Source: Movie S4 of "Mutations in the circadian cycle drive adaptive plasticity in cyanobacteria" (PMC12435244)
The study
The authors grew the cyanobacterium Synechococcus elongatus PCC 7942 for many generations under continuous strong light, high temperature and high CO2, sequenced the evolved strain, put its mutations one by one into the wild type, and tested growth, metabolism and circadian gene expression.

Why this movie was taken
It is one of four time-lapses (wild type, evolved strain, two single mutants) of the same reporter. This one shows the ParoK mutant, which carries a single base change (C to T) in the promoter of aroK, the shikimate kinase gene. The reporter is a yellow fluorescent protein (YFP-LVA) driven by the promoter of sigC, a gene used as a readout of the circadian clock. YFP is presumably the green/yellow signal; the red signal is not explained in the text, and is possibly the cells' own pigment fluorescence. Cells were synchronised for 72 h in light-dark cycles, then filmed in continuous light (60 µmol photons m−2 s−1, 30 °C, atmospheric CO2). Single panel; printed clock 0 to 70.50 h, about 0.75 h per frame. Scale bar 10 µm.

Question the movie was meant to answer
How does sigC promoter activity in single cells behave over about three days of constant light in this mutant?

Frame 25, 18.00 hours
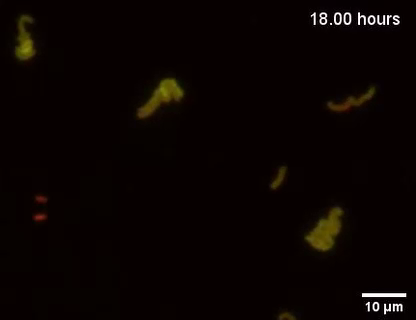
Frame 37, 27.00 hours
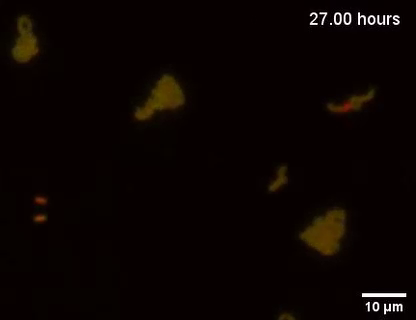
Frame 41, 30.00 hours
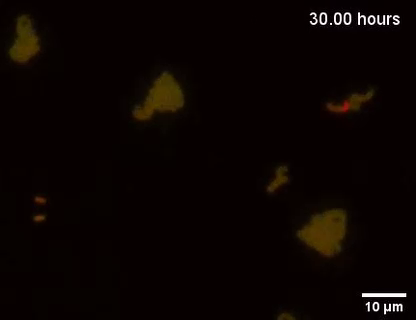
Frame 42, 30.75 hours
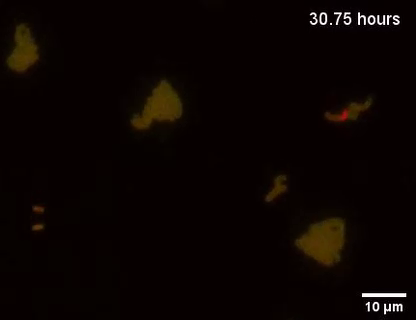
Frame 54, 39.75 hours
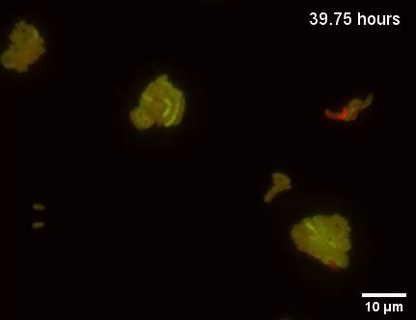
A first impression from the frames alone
A growing lineage keeps weak, early sigC output for three days and stays distinct after contact with a strongly pulsing colony. Frames: the lineage buckles and expands, yet pulses only weakly near 15 and 41 h, ahead of the large colonies. From about 62 h nearly all of it stays dim and pigment-weighted directly beside bright rods; only a few tip cells gain YFP. Established: S. elongatus carries several chromosome copies per cell, so a reporter that is not fully segregated could be inherited at low dosage. Inference: low reporter dosage would explain weak amplitude but not early timing; weak and early together would suggest altered clock output, a new mutation or an inherited metabolic state. It is one lineage in one movie.

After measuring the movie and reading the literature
One bacterial family stays dim beside bright neighbours
In one movie of a cyanobacterial mutant, one small growing family of cells (1 of 5 that could be followed) keeps a daily rhythm in a clock-driven reporter for three days but pulses far more weakly than its neighbours; a second family is weak for two days and then partly recovers, and the cause is untested.

A single rod in the ParoK movie founds a small lineage (S) said to pulse weakly and early for three days. What could not be tested comes first: there is no reporter copy count, no sequence, no second clock reporter and no second ParoK field. The cause is open.

The weakness is real in two cycles. In the second, S rises by 11.7 green units against 27 to 48 in three large colonies, and the green/red ratio agrees. Relative to the large-colony median S rises 0.27, while the weakest patch inside those colonies rises 0.53 and the weakest wild-type patch 0.52. In the third cycle, in sharp focus, 2.6% of S's area ever becomes bright, against 78 to 84% in the large colonies, and neighbour halo supplies 12 to 14 units of what S shows. In the first cycle S is not outside size-matched patches. The floor between pulses is normal, so only the pulse is small.

The earliness is mostly relative. S leads the lower-right colony by 4.5 h, then 2.25 h, then less than an hour. Its first peak at 15 h is where the paper's own ParoK cells peak, at about 15 to 17 h; the large colonies here are late.

A second lineage of the five, the red-marked chain, is even weaker and earlier for two cycles. In the third, 27% of its area fires, far more than S but well short of the large colonies. Weak-and-early is therefore at least partly reversible in one of two cases. A tip group that seems to descend from S also fires. The chain grew slowly, S did not, so slow growth does not explain S. Both weak lineages were the smallest, however, and size or crowding remains confounded, although another colony pulsed strongly at a similar size.

Zero of three other movies shows a weak lineage, but two do not pulse clearly and wild-type lineages merge early.

The paper plots a two- to threefold spread of trace amplitude in ParoK and wild type without discussing it. Earlier work shows single-lineage spread with this reporter, and precise phase inheritance with separate amplitude noise and uneven agarose pads.

My reading is ordinary lineage-to-lineage variation in output strength with the rhythm intact. Reporter dosage, a heritable state and a mutation cannot be told apart from one lineage in a compressed movie. The other four stage positions would show how common weak lineages are.

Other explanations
1) Heritable clock-output or metabolic state, or a new mutation: about 18%. For: S is weak over about 3 area doublings up to 52 h and again at 62-69 h. Against: one lineage; its lead shrinks; a tip group fires. Untested.
2) Low reporter copy number (incomplete segregation at NS1): about 14%. For: polyploid organism; equal floor with a small pulse fits if the floor is mostly autofluorescence. Against: a tip group reaches 159; does not explain early phase. Random segregation could in fact produce a few bright cells, so the tip does not exclude it. Untested.
3) Small colony size, crowding, blur or focus as whole cause: about 13%. For: 2 of 2 small lineages weak and 3 of 3 large ones strong in cycle 2; cycle 1 overlaps size-matched patches; focus poor before frame 84. Against: UL was strong at about 750 px (90th percentile rise 57) in cycle 1, S was dim in sharp frames when larger than that, published ParoK chains are bright when small (Fig. 4D).
4) Slow growth or stress as sole cause: about 5%. Fits R, not S.
5) Light spill making S look rhythmic: excluded for cycles 1-2 (colonies apart); adds 12-14 units in cycle 3.

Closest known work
Nearest, opened at passages: PMC5199125 (Martins 2016, source of the reporter). Same: PsigC-YFP single-lineage traces, one peak per cycle, spread shown as standard deviation; sigC represses itself, deletion raises amplitude 3.5-fold. Differs: wild-type aroK, and no persistently weak clone in the passages read. Left as new: one lineage in ParoK weak as a clone in two secure cycles.
PMC12000584 (opened at passages): kaiBC reporter in microfluidics; phase inherited precisely at division, amplitude fluctuations contribute separately, agarose pads called heterogeneous. Different reporter.
PMC6275512 (opened at passages): clock and cell size; no reporter amplitude, not a match.
Not opened, search results only: PMC6070526, PMC6478999, PMC9360974 (clock noise, ploidy and segregation); PMC10359894 (lineage memory of mar operon).

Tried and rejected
My first draft said R 'recovers and fires strongly'. Measured, only 27% of its area ever exceeds 120, against 78-84% in large colonies, and its patch median of 120 lies below the large colonies' 1st percentile of 130; narrowed to partial recovery. Size or blur as full cause: not supported by matched patches in cycles 2-3, but not excluded. Focus: sharpness jumps from 0.006 to 0.016 at frame 84; S stays dim in the sharp frames. Pigment weighting: green/red at trough is alike, so the redder look is missing YFP. Early peak means weak pulse: correlation 0.31 in large-colony patches, which overlap and are cut off at 69 h. Slow growth: fits R only. Automatic segmentation loses S after contact, so cycle 3 used hand-drawn regions. Trackers for the two non-growing cells merged and were not used. Patches overlap, so patch counts are not independent samples.

